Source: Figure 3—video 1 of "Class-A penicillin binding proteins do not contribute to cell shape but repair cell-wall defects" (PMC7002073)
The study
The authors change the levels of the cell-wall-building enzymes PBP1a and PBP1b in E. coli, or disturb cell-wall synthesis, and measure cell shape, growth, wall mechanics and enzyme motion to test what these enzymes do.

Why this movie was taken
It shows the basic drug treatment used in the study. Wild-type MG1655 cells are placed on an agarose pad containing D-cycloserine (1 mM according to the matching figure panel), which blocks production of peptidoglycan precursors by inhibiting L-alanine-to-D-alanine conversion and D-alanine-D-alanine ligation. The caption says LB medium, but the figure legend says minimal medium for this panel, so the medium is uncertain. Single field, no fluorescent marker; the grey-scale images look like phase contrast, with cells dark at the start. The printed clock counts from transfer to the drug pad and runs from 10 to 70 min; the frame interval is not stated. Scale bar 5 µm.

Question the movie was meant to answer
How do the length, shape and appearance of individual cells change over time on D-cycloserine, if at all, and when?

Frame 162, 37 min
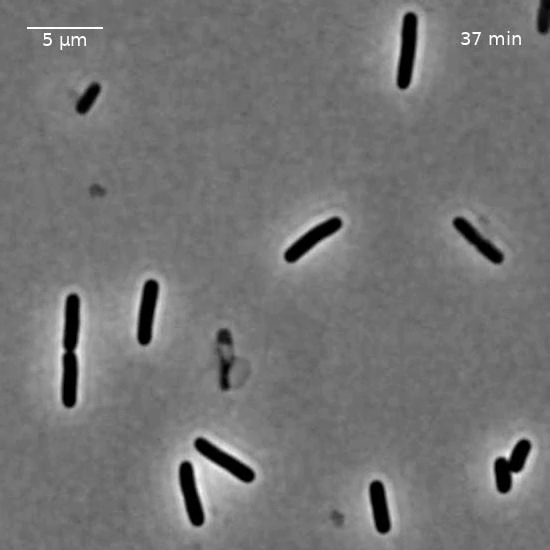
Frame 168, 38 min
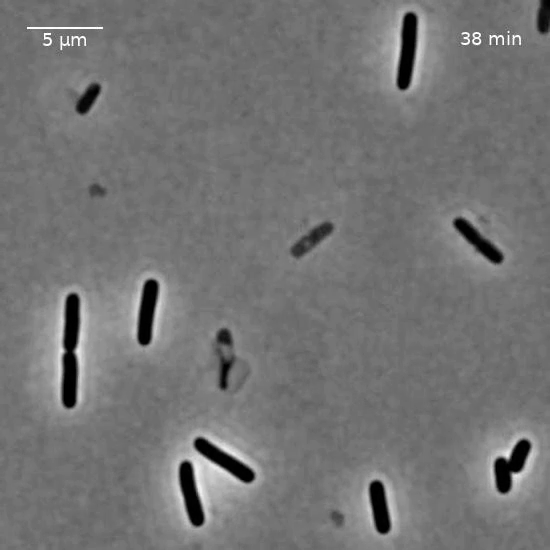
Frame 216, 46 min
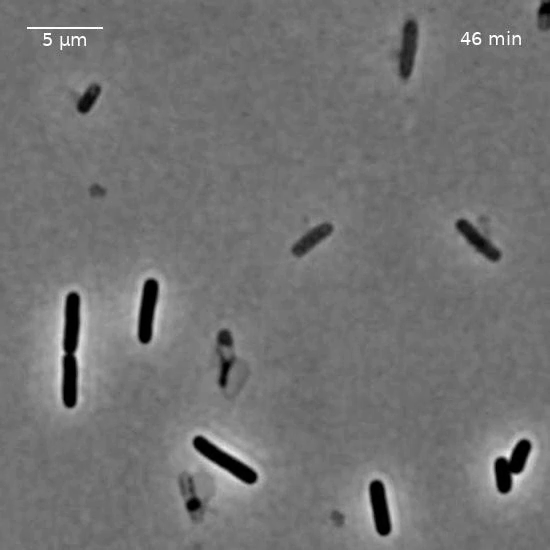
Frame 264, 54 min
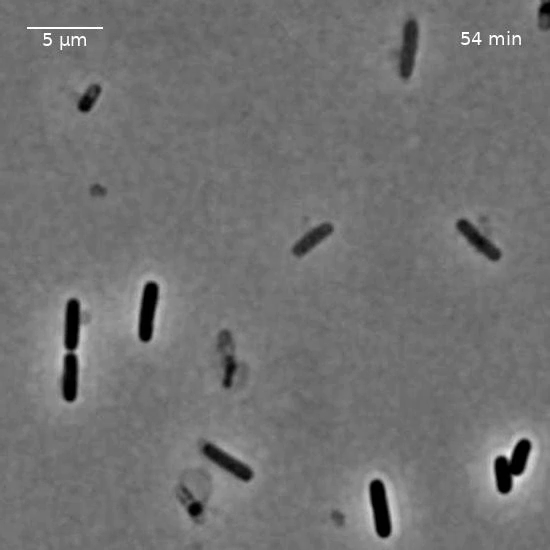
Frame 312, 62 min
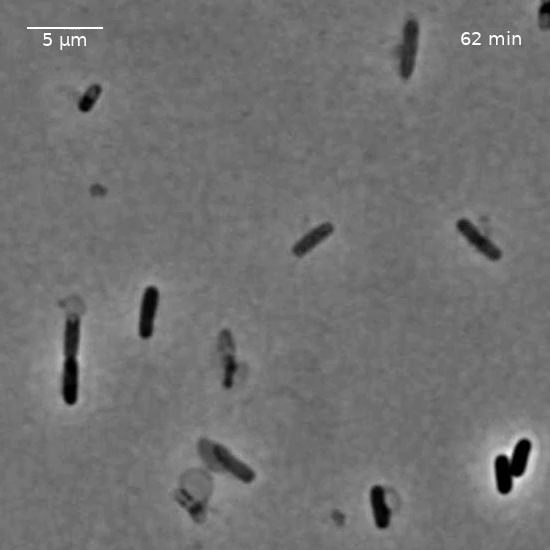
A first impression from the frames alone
Retained polar cap empties late, just as the ghost's vesicle rounds up and then collapses. Seen: about 18 min after lysis one pole still holds a dark cap and the flank vesicle is angular (47 min). By 49 min the cap is reduced to an outline and the vesicle is larger and rounder; by 51 min it is smaller. Inference: contents may have been held in a resealed or gelled polar compartment, and its late rupture could have emptied into the space continuous with the vesicle, swelling and bursting it. The notes reported the vesicle cycle but not its coincidence with the loss of the cap. This is one cell at one image per minute, so the causal order is unresolved.

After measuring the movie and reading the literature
Leftover contents spill into dead cell's sac
In two of nine drug-lysed bacteria in one movie, a dark remnant of cell contents lasted 16-20 minutes and then suddenly lost density, while the pale sac on the same dead cell darkened in the same one-minute image; both sacs collapsed two to three minutes later, for reasons not tested.

The first reader saw, in one lysed cell, a dark polar cap fade as the ghost's side vesicle rounded and then shrank. What the movie cannot test should come first: there is no membrane or content marker, and one image per minute cannot order events within a minute.

The observation is real. The first ghost kept its cap for about 20 min after lysis, then lost a third of its density in the image at 48 min. In that image the vesicle darkened by 5.3 units, against earlier steps with SD 0.40. It also grew from 1.34 to 1.85 um2 over two images and became round. The dense lower rod did not change. At 50 min the vesicle crumpled.

It is not a single cell. The lower-left ghost kept a dark ball for 16 min, lost part of it at 60 min, and its vesicle darkened by 5.1 units in that image; it collapsed at 63 min. Of nine lysed cells in view, these two show an abrupt late remnant loss, and both show the linked sac darkening.

Halo is a real danger: when a neighbour lysed at frame 222, the second vesicle's mask moved by about 14 units. I therefore compared each vesicle with the area just outside it. That contrast stayed flat at frame 222 but rose by about 5 units at both remnant losses, and the steps survive shrinking or shifting the masks.

Part of the reader's story fails. The second vesicle did not swell or round up, and its contrast fell back to baseline before it collapsed. So swelling is 1 of 2, and bursting by overload is unproven (about 35%); other sacs vanish without any late remnant loss. Density lost and gained match only roughly: gain exceeds loss in the first ghost and falls short in the second. The first sac also re-forms and darkens again after collapsing.

The best reading is that a piece of cytoplasm stayed enclosed, probably by resealed inner membrane, then gave way into a space joined to the sac, probably bounded by outer membrane. Transfer is likely (about 75%); the membranes are inferred, and a loosening gel is not excluded.

The source paper's passages and figures that I read stop at lysis. The nearest paper is on lambda lysis, where inner-membrane holes are thought to raise outer-membrane blebs. New here is only the delay and the pre-existing sac, in two cells.

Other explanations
1. Halo, focus, display or codec artefact. For: a neighbour's halo loss moved ghost 2's mask by about 14 units at frame 222, and the mirror region rose 1.2 at frame 300. Against: contrast with the adjacent outside was flat at 222 but rose about 5 at both remnant losses; other ghosts flat. About 8%.

2. Sac swells first and tears the remnant. For: order within one minute is unresolved. Against: areas flat beforehand in both; ghost 2 never swells. About 8%.

3. Coincidence of remnant loss and sac darkening. Against: same image in 2 of 2, each step larger than every earlier one tested. About 4%. Coincidence of the later COLLAPSE is much likelier, about 50%: brief sacs in the top and right cells vanish without a late remnant loss.

4. Gelled cytoplasm or nucleoid loosening rather than a sealed compartment rupturing. For: residual density stays. Against: long plateau, abrupt step. About 30%; it would still allow transfer to the sac.

5. Sac filled from the lower rod. Against: ghost 1's rod unchanged at the step. It could explain the re-darkening after collapse, when the rod fades. About 5% for the step itself.

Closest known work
Nearest, PMC10865782 (opened by passages): lambda holin lysis; in spanin mutants with EDTA, inner-membrane holes are hypothesised to raise blebs in the adjacent outer membrane, and 70% of 44 cells formed polar blebs before lysing. Same: inner-membrane failure feeding an outer-membrane bleb. Differs: phage, whole-cell first lysis. Left as new: the late event, 16-20 min after lysis, into a sac that already exists.

PMC8372035 (opened by passages): beta-lactam bulging, swelling and lysis, bulge lifetime about 3 min. Same: minutes-scale sac failure. Differs: before lysis and turgor-driven.

PMC8289217 (opened by passages): phage T4/T7 explosive lysis and vesicles from fragments. Differs: no transfer from a remnant in the passages read.

PMC4834629 (abstract only): fragments anneal into vesicles after explosive lysis; makes resealing plausible. Yao 2012 and Wong & Amir 2019 were seen only as citations and not read.

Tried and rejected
Filling-swells-then-bursts as a general rule: rejected as such, since ghost 2's sac neither grew nor rounded and its contrast fell before collapse. Global brightness or focus change: rejected. Halo as the whole explanation: a real confound at frame 222, rejected for frames 228 and 300 by local contrast. Codec or duplicated frames: rejected. Early control boxes and some montages were misplaced because of the panel title offset and were redone. Looking for more repeats: upper-left keeps its dark end to the finish; bottom and left cells keep their sacs; top and right show brief dark sacs during primary lysis. All ten searches used; none found this sequence.

